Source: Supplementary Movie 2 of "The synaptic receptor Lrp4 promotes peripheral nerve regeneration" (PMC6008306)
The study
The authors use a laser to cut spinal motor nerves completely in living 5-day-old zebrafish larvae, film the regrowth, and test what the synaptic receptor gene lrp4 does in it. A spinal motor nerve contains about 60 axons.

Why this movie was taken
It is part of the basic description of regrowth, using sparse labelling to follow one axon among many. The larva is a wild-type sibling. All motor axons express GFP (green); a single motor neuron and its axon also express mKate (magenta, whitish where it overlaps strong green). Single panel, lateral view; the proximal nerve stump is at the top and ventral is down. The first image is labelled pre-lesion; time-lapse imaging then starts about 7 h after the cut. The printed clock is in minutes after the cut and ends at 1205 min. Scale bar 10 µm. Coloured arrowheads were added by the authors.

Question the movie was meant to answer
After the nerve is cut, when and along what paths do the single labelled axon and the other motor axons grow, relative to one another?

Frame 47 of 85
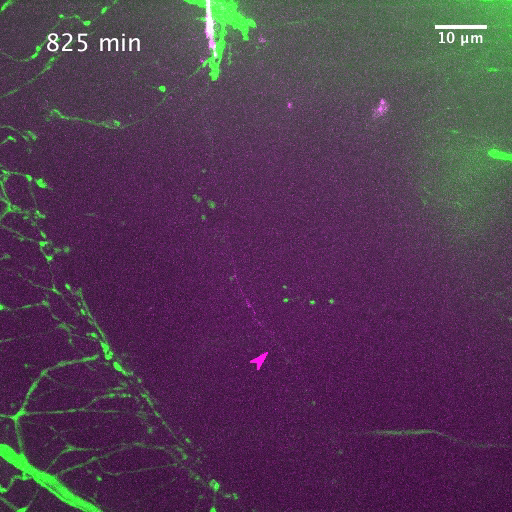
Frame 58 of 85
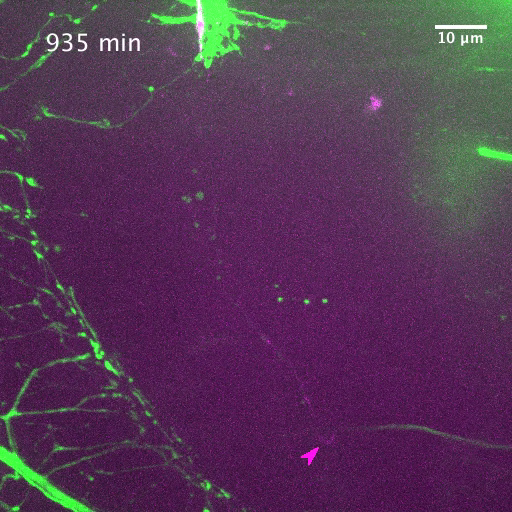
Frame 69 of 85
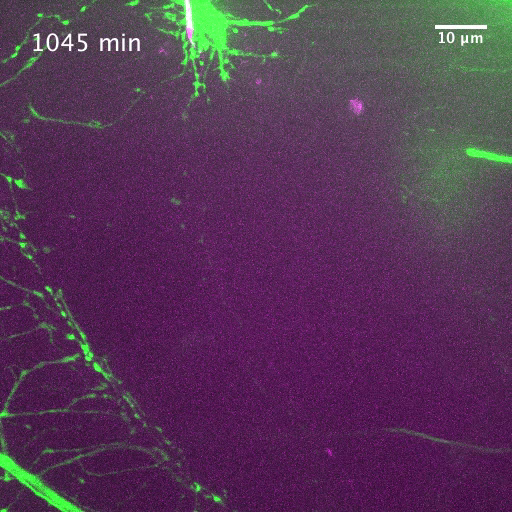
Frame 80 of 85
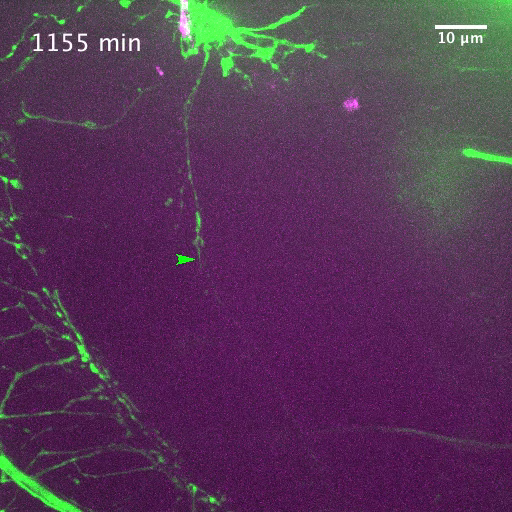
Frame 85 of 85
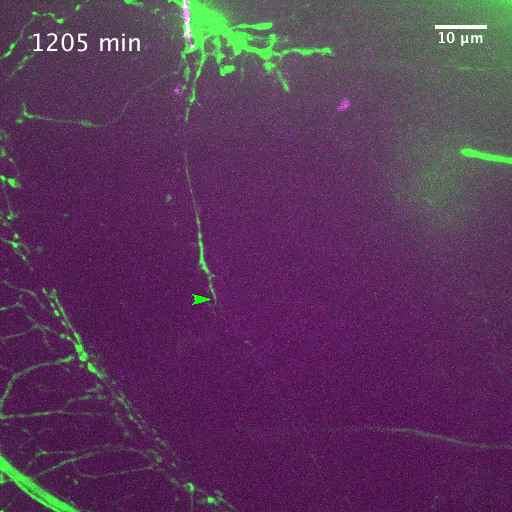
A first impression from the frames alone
The follower speeds up as a sideways arm at its base disappears. At 1085 min the young follower is sharply hooked at its base, where it appears to meet a thin process running the opposite way, so the two look like arms of a T. By 1105 min the sideways arm is gone, the hook is opening, and the ventral arm has begun its fast run; by 1155 min the base is nearly straight. The notes record the sideways loss and the run separately. The timing suggests that one neuron held two headings, and that dropping the wrong one freed material or tension for the arm on the pioneer's track. Branch competition is known in other neurons. That these are sister arms is inference.

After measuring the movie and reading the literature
Sideways arm belongs to a neighbour, not follower
One regrowing nerve fibre does start its run in the same 10-minute interval in which a sideways process at its base vanishes, but in all four frames measured that process is joined to a neighbouring sprout and not visibly to the fibre, so the idea that one neuron dropped a wrong branch to speed up the right one is not supported.

After a motor nerve is cut, axons at the stump put out many short sprouts before a few cross the gap. The claim was that one follower axon had two arms in a T, and that losing the sideways arm released the ventral arm. The deciding tests (raw z-stack, single-cell label, ablation) cannot be run on this flat movie, and there is one event.

The timing is real. The follower's tip is nearly stationary over 1055-1095 min, then advances 7.4 µm in 10 min and 23 µm in 40 min. A sideways process near its base is present at 1095 min and gone at 1105 min. Loss and run share one interval, so neither is shown to come first.

The anatomy is not as described. The follower's shaft continues into the stump, while the sideways process hangs from a second sprout about 5 µm away. In 4 of 4 frames the process is joined to that sprout well above background, while its best path to the follower is no better than empty background. By 1105 min the sprout has pulled back into a bulb. The test is imperfect: the follower's own shaft is lost in 1 of 6 frames, so a dim link is not excluded.

The order also argues against release. The tip had paused, and the base was hooked, before the arm came near; straightening had begun while the arm was present. In Movie 1, one of two follower runs examined goes ahead while a stump arm persists and lengthens; the other is ambiguous. The mutant movies give no scorable run.

Some measurements go the other way. The largest losses of processes near the follower, out of 30 intervals, fall in the two ending at 1095 and 1105 min. The follower's own 2 µm spur also disappears at 1105 min. A shared local cause, or a role for that spur, therefore stays possible. Later pauses occur without an arm but are shorter.

What starts the run is untested. The paper offers the ordinary setting: sprouts extend and retract, then followers grow fast on the pioneer, this one at 0.36 µm/min. Its figure skips these minutes. The dynein paper describes probing, stabilisation and rapid growth after the same injury. Sibling branch competition is an established idea, but sisters are not shown here. I judge the T an appearance made by a passing neighbour, with low interest.

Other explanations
1. Sister arms of one neuron, loss of one freeing the other (first reader). About 5%. For: shared interval, imperfect link test (frame 76). Against: 4 of 4 frames assign the arm to the neighbour; pause and hook predate it.
2. The follower's own 2 µm spur is a true side branch whose loss goes with the run. About 8%. For: touches the shaft in frames 72-74, at noise in 75. Against: filopodium-sized, n=1, order unresolved.
3. A local common cause (glia, for example) makes exploratory sprouts subside and favours the run. About 8%. For: the largest process losses cluster at frames 74-75. Against: Movie 1's first run has persistent sprouts. Glia unlabelled, so untested.
4. Contact with the neighbour held the follower back. About 4%. For: closest approach frames 73-74. Against: tip already nearly still in 71-72 with a clear gap.
5. Focus loss or repeated frames explains the disappearance. Very unlikely: frames distinct, drift small, debris spots steady over frames 70-75.

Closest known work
Nearest: PMC6396928 (dynein; opened, passages read). Same nerve injury; describes growth cones extending (3.54 events per 8 h) and retracting (1.08 per 8 h), then stabilisation, then rapid sustained growth. It covers the probe-then-run sequence; the passages read do not tie loss of a side branch to acceleration.
PMC6008306 (source; passages read): same sprout turnover and fast followers.
PMC10464982 (opened): mistargeted regenerating motor axons retract selectively; later, in the fin, no sister-branch speeding.
PMC3911915 (opened): sibling neurite competition modelled through tubulin, with experimental precedents; here sisterhood is not shown.
PMC3240471 (not opened; abstract): same idea in a model.
Left as new: nothing established; only an unordered coincidence in one follower.

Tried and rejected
Automatic tip trace failed after frame 75 because the signal is beaded; arrowheads were used instead. Base-shape path is coarse, so only its trend is used. Red-channel profile failed to locate the pioneer. I first argued that sprout turnover made the coincidence expected; a check does not support that, since losses peak at frames 74-75, so I withdrew it. I also withdrew the claim that later pauses equal this one: they are shorter. Searches did not return the source's ref. 28, so it was not read.

